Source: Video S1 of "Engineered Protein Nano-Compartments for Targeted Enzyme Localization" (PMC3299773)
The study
Some bacteria build bacterial microcompartments, polyhedral protein shells about 100-150 nm across that enclose related enzymes. Salmonella enterica makes Eut microcompartments when grown on ethanolamine. The authors study the Eut shell proteins, in Salmonella and expressed in E. coli, and test whether short N-terminal sequences predicted to be targeting signals direct foreign proteins to the shells.

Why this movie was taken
It follows one tagged protein over time in the native host. The cells are live S. enterica carrying plasmid pBBRBB-EutC1-19-EGFP, which constitutively expresses EGFP fused to the first 19 amino acids of the enzyme EutC, a predicted targeting signal. They were grown with ethanolamine to induce Eut microcompartments. Single panel, greyscale; bright signal is EGFP fluorescence. The shells themselves are not separately labelled. Nikon Eclipse E800 fluorescence microscope; one image every 15 s, shutter open only during exposure. The printed clock (hours:minutes:seconds) runs from 00:00:00 to 00:22:45. No scale bar is shown.

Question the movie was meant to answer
How is the tagged EGFP distributed inside living Salmonella cells grown on ethanolamine, and does that distribution change, or stay the same, over time?

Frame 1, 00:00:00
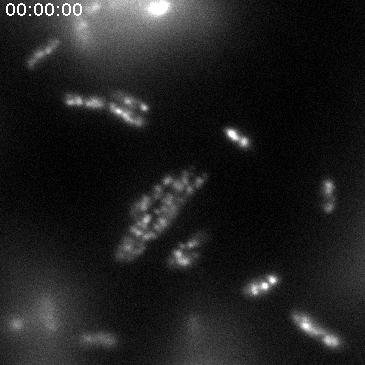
These Salmonella were grown on ethanolamine, which induces Eut microcompartments, the normal site of its breakdown. Within the protein shell, the ammonia lyase EutBC splits ethanolamine into ammonia and acetaldehyde, and partner enzymes convert the acetaldehyde onward to ethanol and acetyl-CoA. From other work, the shell is thought to keep this volatile, toxic intermediate near the enzymes that use it. Cargo can be recruited by short, probably helical N-terminal sequences: in Salmonella, EutC's binds EutQ, an adaptor linking cargo to shell [PMC12487888], though related tags may bind shell proteins directly [PMC11157265]. Here EutC's first 19 residues are fused to EGFP, so the movie asks whether that tag alone confines a foreign protein, and whether the confinement lasts.

At the start, EGFP is already concentrated in discrete foci, whereas freely diffusing EGFP would fill each rod evenly. The dimmer haze between them mixes blur with any unbound EGFP. The short rods hold a few foci, often in a row along the cell; the broad central body, either one enlarged cell or several rods packed side by side, holds dozens, separated by darker gaps. Some cells look smoother, partly because they lie out of focus. The foci fit cargo gathered in compartments, but shells of 100–150 nm are below the resolution limit, so one focus may be one shell or a cluster. Without a shell label, EGFP aggregates also remain possible, although in Salmonella mutants that cannot link cargo to shells, cargo gathers into one polar mass instead [PMC12487888].

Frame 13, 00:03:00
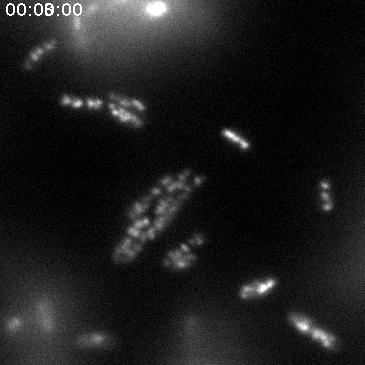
The tagged EGFP stays gathered in foci, but the foci shift within the cells. The rod at the far right goes from two unequal patches to three spots in line. In the paired rods near the top, one strong spot builds by about one minute, persists, then gives way by three minutes to several weaker ones, probably foci crowding together and separating, or moving through focus. The small bright rod's two spots blend into a nearly continuous bar. The cells themselves barely move, so this is internal rearrangement with no common direction.

Free EGFP would spread through a cell this size within about a second, so foci lasting minutes mean the tag is held on something much larger. Wandering shell-sized particles, jostled in a crowded cytoplasm, would fit. One large aggregate parked at a pole fits less well, though small mobile aggregates remain possible. Individual foci cannot be followed confidently, especially in the central body, which stays densely spotted.

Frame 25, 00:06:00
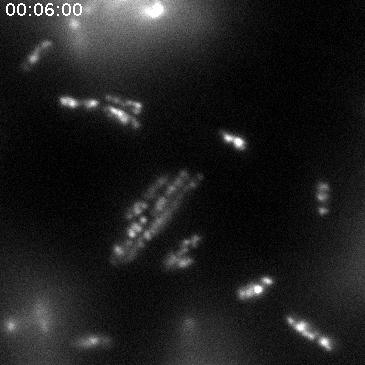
The tagged EGFP is still held in foci that rearrange without dispersing or collecting into one mass. The rod at the far right keeps three foci in line for most of the interval, but their spacing changes, leaving two close together and one apart. The small bright rod's continuous bar resolves again into two unequal spots. Its earlier blending was therefore probably foci crowding below the resolution limit, not fusion.

Much of each cell's arrangement is replaced within one to two minutes, with no common direction. That suggests particles wandering at random through the cytoplasm, perhaps hindered by the nucleoid, rather than carried by directed transport. Protein aggregates in E. coli also diffuse passively and keep largely to nucleoid-free space [PMC3636022], so motion alone does not identify shells, and images 15 s apart are too sparse to show whether single particles are caged. Changes in focus also contribute, notably in the longer lower-right rod, where hazy patches sharpen into a row of foci.

The central body shows three parallel rows of foci separated by dark lanes. The rows lie only slightly farther apart than the width of an isolated rod, favouring several rods packed side by side over one enlarged cell. Each probably carries its own set of compartments, though aggregates are still not excluded.

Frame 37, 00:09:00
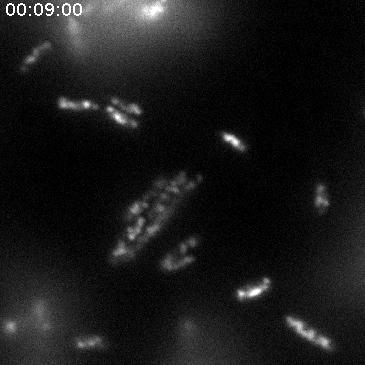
The tagged EGFP remains confined to foci after nine minutes, while the foci keep reshuffling within nearly stationary cells. The small bright rod blends into a bar, resolves into two spots by eight minutes and blends again. This reversibility supports close approach below the resolution limit rather than fusion. In the rod at the far right, three foci in line draw together into a staggered cluster, so they also shift across the cell's width. By contrast, the strongest focus in the shorter lower-right rod stays near the cell's bend, so not every focus roams equally.

The small group beside the central body now shows two limbs, each about as wide as a rod, that meet at one end and diverge at the other. The dark space between them is therefore more likely a gap between two adjacent rods than a nucleoid inside one cell, although without a DNA or membrane label I cannot be certain. In the central body the foci shuffle along the three rows, but the dark lanes between the rows stay in place, as cell boundaries would. This strengthens the case for packed rods.

Some foci look slightly dimmer, probably from bleaching or focus. No in-focus cell shows the even cytoplasmic filling expected if the cargo were released.

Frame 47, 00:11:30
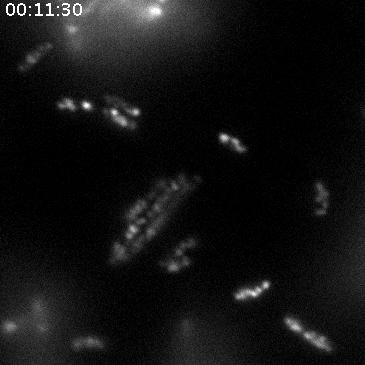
The tagged EGFP remains in mobile foci, and what now stands out is how dark the space between them can become. In the left rod of the upper row, a nearly continuous band separates within about a minute into two bright groups, with a gap only about a quarter as bright as either. The group nearer the outer end then loosens into several foci, while the other focus barely moves. If this is one cell, little EGFP is free in its cytoplasm, and a nucleoid could also keep large particles out of the gap. A septum between two daughter cells would look similar, but foci spanned this same site at about 2:30, which argues against a completed one. The longer lower-right rod's narrow mid-length gap is equally ambiguous, having come and gone since the start.

The small bright rod resolves by 11 minutes into one strong focus and a fainter pair, so my earlier count of two was too low. The far-right rod's cluster spreads back along the cell, again without lasting coalescence. The central body keeps its three lengthwise rows, still in the same places, as packed rods would.

The dimming comes partly in abrupt steps, at 9:45 and 11:30, shared by every cell and by the out-of-focus glow. Illumination or image scaling therefore contributes besides bleaching; cargo release need not, but very faint free EGFP could be lost in the dark gaps.

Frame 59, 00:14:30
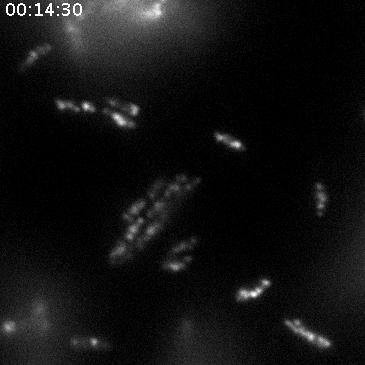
The tagged EGFP is still held in mobile foci, and where those foci can go now hints at cell boundaries. In the longer lower-right rod, foci fill the narrow gap I flagged earlier, so that gap was probably just a space between particles, not a septum. In the left rod of the upper row, the outer group stretches toward its neighbour, narrowing the dark break without closing it. Because foci spanned that site in the first three minutes, a nucleoid or a chance gap between particles explains the break at least as well as a septum.

In the central body, foci reshuffle within short blocks that keep their places and are separated by dark gaps. This strengthens the case for packed rods, each confining its own particles, though nucleoids could also subdivide the rows.

In the small bright rod, the strongest signal moves from one end to the other. Particle regrouping or focus could cause this, but it argues against one large aggregate fixed at a pole. Small mobile aggregates remain possible.

All cells dim until about 14:00, then brighten together at 14:15 along with the out-of-focus glow, so brightness here does not measure gain or loss of cargo.

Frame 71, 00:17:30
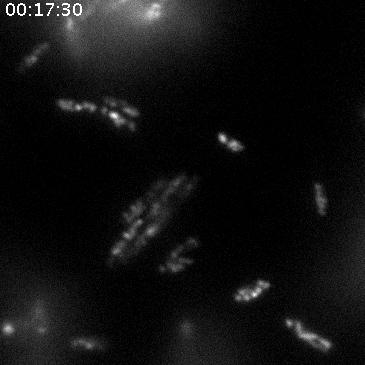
The tagged EGFP stays in mobile foci, which now trace more of the space open to them inside each rod. In the shorter lower-right rod, foci strung along a single bent line become two rows around a darker middle in the broader half, while the strongest focus holds its place at the bend. The longer rod beside it forms a similar loop toward one end. Particles pushed to the edge by a nucleoid would look like this, and the pattern is more persuasive here than in the small group, which is probably two rods, because each outline here looks like one rod. Without a DNA label, though, it could be a chance arrangement.

In the left rod of the upper row, foci largely bridge the dark break by about 16:30, and a focus then sits at the site of the break itself. That makes a completed septum or two abutting cells unlikely there.

In the lower paired rod, a bright patch spreads into a band, then a strong focus reappears by 17:00, probably through regrouping or focus changes. The far-right rod's foci blend into a bar, but given the earlier reversals, this need not mean fusion or release.

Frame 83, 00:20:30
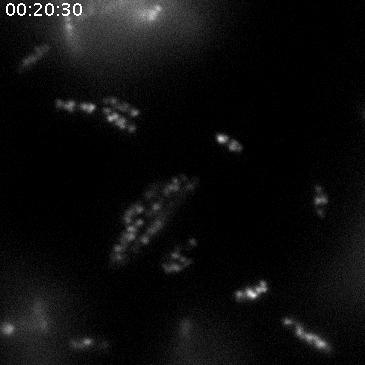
The tagged EGFP stays gathered in separate foci after more than twenty minutes, and structures that looked merged come apart again. The far-right rod's bar resolves from about 18:30 into a foci cluster; by 20:30 two foci sit side by side at mid-cell with a fainter one toward each end, so the bar was neither fusion nor release, and my count of three was probably too low. In the lower paired rod, the strong focus lasts to about 18:30, then spreads out, leaving a row of similar foci by 20:30. It was therefore probably several particles crowded together, which a single solid aggregate would explain less well, though small aggregates remain possible. In the left rod of the upper row, the dark break reopens by about 20:15 where it was before. Particles seem to avoid that site without being barred from it, as a nucleoid might cause.

The loops come and go: the longer lower-right rod's closes after 18:45, and the shorter rod's breaks up after 20:00. A stable central obstacle should keep a loop open, unless the particles move above or below it, so nucleoid exclusion there is less persuasive than it looked. The shorter rod's strongest focus has nevertheless stayed at the bend, so one particle or cluster there is held more firmly than the rest, or keeps being replaced by others.

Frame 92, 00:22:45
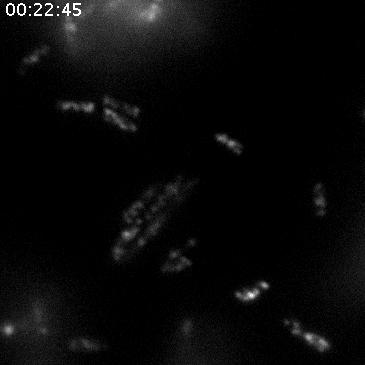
At the end of the movie, the tagged EGFP is still held in foci: its confinement lasts nearly 23 minutes while the particles' arrangement keeps changing. In the left rod of the upper row, foci fill the reopened dark break again by about 21:45 and still partly bridge it at the end, which favours one undivided cell with a zone its particles tend to avoid. The lower paired rod's row gathers into a bright patch by 21:30, then spreads into a thin line. In the central body, a strong focus builds by about 21:30 and persists, probably through local crowding, while the three rows keep their places.

The longer lower-right rod briefly regains a loop, so nucleoid exclusion remains possible, but only as a loose constraint.

Overall, cargo held on mobile, shell-sized particles fits best. The dimming mixes bleaching with field-wide brightness changes. The movie alone cannot prove that EGFP is inside shells, or exclude slow exchange or small aggregates; untagged EGFP, uninduced cells and a shell label would test this. In E. coli, a near-identical EutC tag on GFP forms mobile foci only when the eut genes are induced [PMC11334477], which supports the compartment reading.

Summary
*Salmonella* grown on ethanolamine builds Eut protein shells around the enzymes that break it down. From other work, these shells are thought to hold in toxic acetaldehyde. Short N-terminal sequences can recruit enzymes to such shells; EutC's does so through the adaptor EutQ [PMC12487888]. Here EutC's first 19 residues are fused to EGFP.

At 00:00:00 the tagged EGFP is already gathered in foci, so the movie shows its retention, not shell assembly or loading. The foci then reshuffle inside nearly stationary cells, largely replacing each arrangement within two to three minutes. The small bright rod's two spots blend by 3 minutes, separate by 6, blend again by 9, and resolve into three foci by 11. The far-right rod's three foci cluster, look like a bar at 17:30, and separate again by 20:30. A dark break in the left upper rod is bridged at 2:30, clear at 11:30, bridged by 16:30, open at 20:15 and partly bridged at the end.

Fluorescence changes little for about six minutes, then declines unevenly. Abrupt steps, some upward, are shared with the out-of-focus glow, so bleaching is not the only cause. No in-focus cell shows even filling. Cargo held on mobile, shell-sized particles fits best.

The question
The tagged EGFP sits in multiple foci per cell, about two to six resolvable in isolated rods and about thirty in the central body. This punctate distribution lasts all 22:45, while the positions and apparent grouping of the foci change repeatedly.

The movie answers the distribution question clearly at this resolution: 00:00:00, 06:00 and 22:45 show persistent foci, and 17:30 compared with 20:30 shows that an apparent bar can resolve again.

It only partly supports targeting to Eut compartments. With no shell label or untagged EGFP, it cannot show that cargo is inside shells or rule out small aggregates. Related work favours compartments: a near-identical tag in *E. coli* forms mobile foci only after *eut* induction [PMC11334477], and *Salmonella* cargo cut off from shells gathers into one polar mass [PMC12487888]. Steady foci cannot exclude slow exchange of EGFP between particles.

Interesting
1. Most foci crowd and separate without lasting coalescence, so most particles probably neither stick together nor stay anchored. There are exceptions: the shorter lower-right rod's brightest focus stays at its bend from about 5:00, and the left upper rod's inner focus holds its place from about 6 to 16 minutes. I am moderately confident, because focus changes can mimic regrouping. Faster imaging in three dimensions, with sparse photoactivated cargo, would show whether these sites trap particles or hold larger clusters.

2. Foci sometimes surround a darker middle, as in both lower-right rods at 17:30, and the left upper rod's break recurs at one site. A nucleoid could loosely exclude large particles. My confidence is low, because the loops come and go and foci sometimes cross the break. A DNA stain with the shell label, then drug-induced nucleoid compaction, would test it.

3. The central body holds its foci in three lengthwise rows whose dark lanes stay in place throughout, spaced only slightly wider than an isolated rod. It is probably several packed rods. My confidence is moderate to high. A membrane stain would settle it and allow foci to be counted per cell.

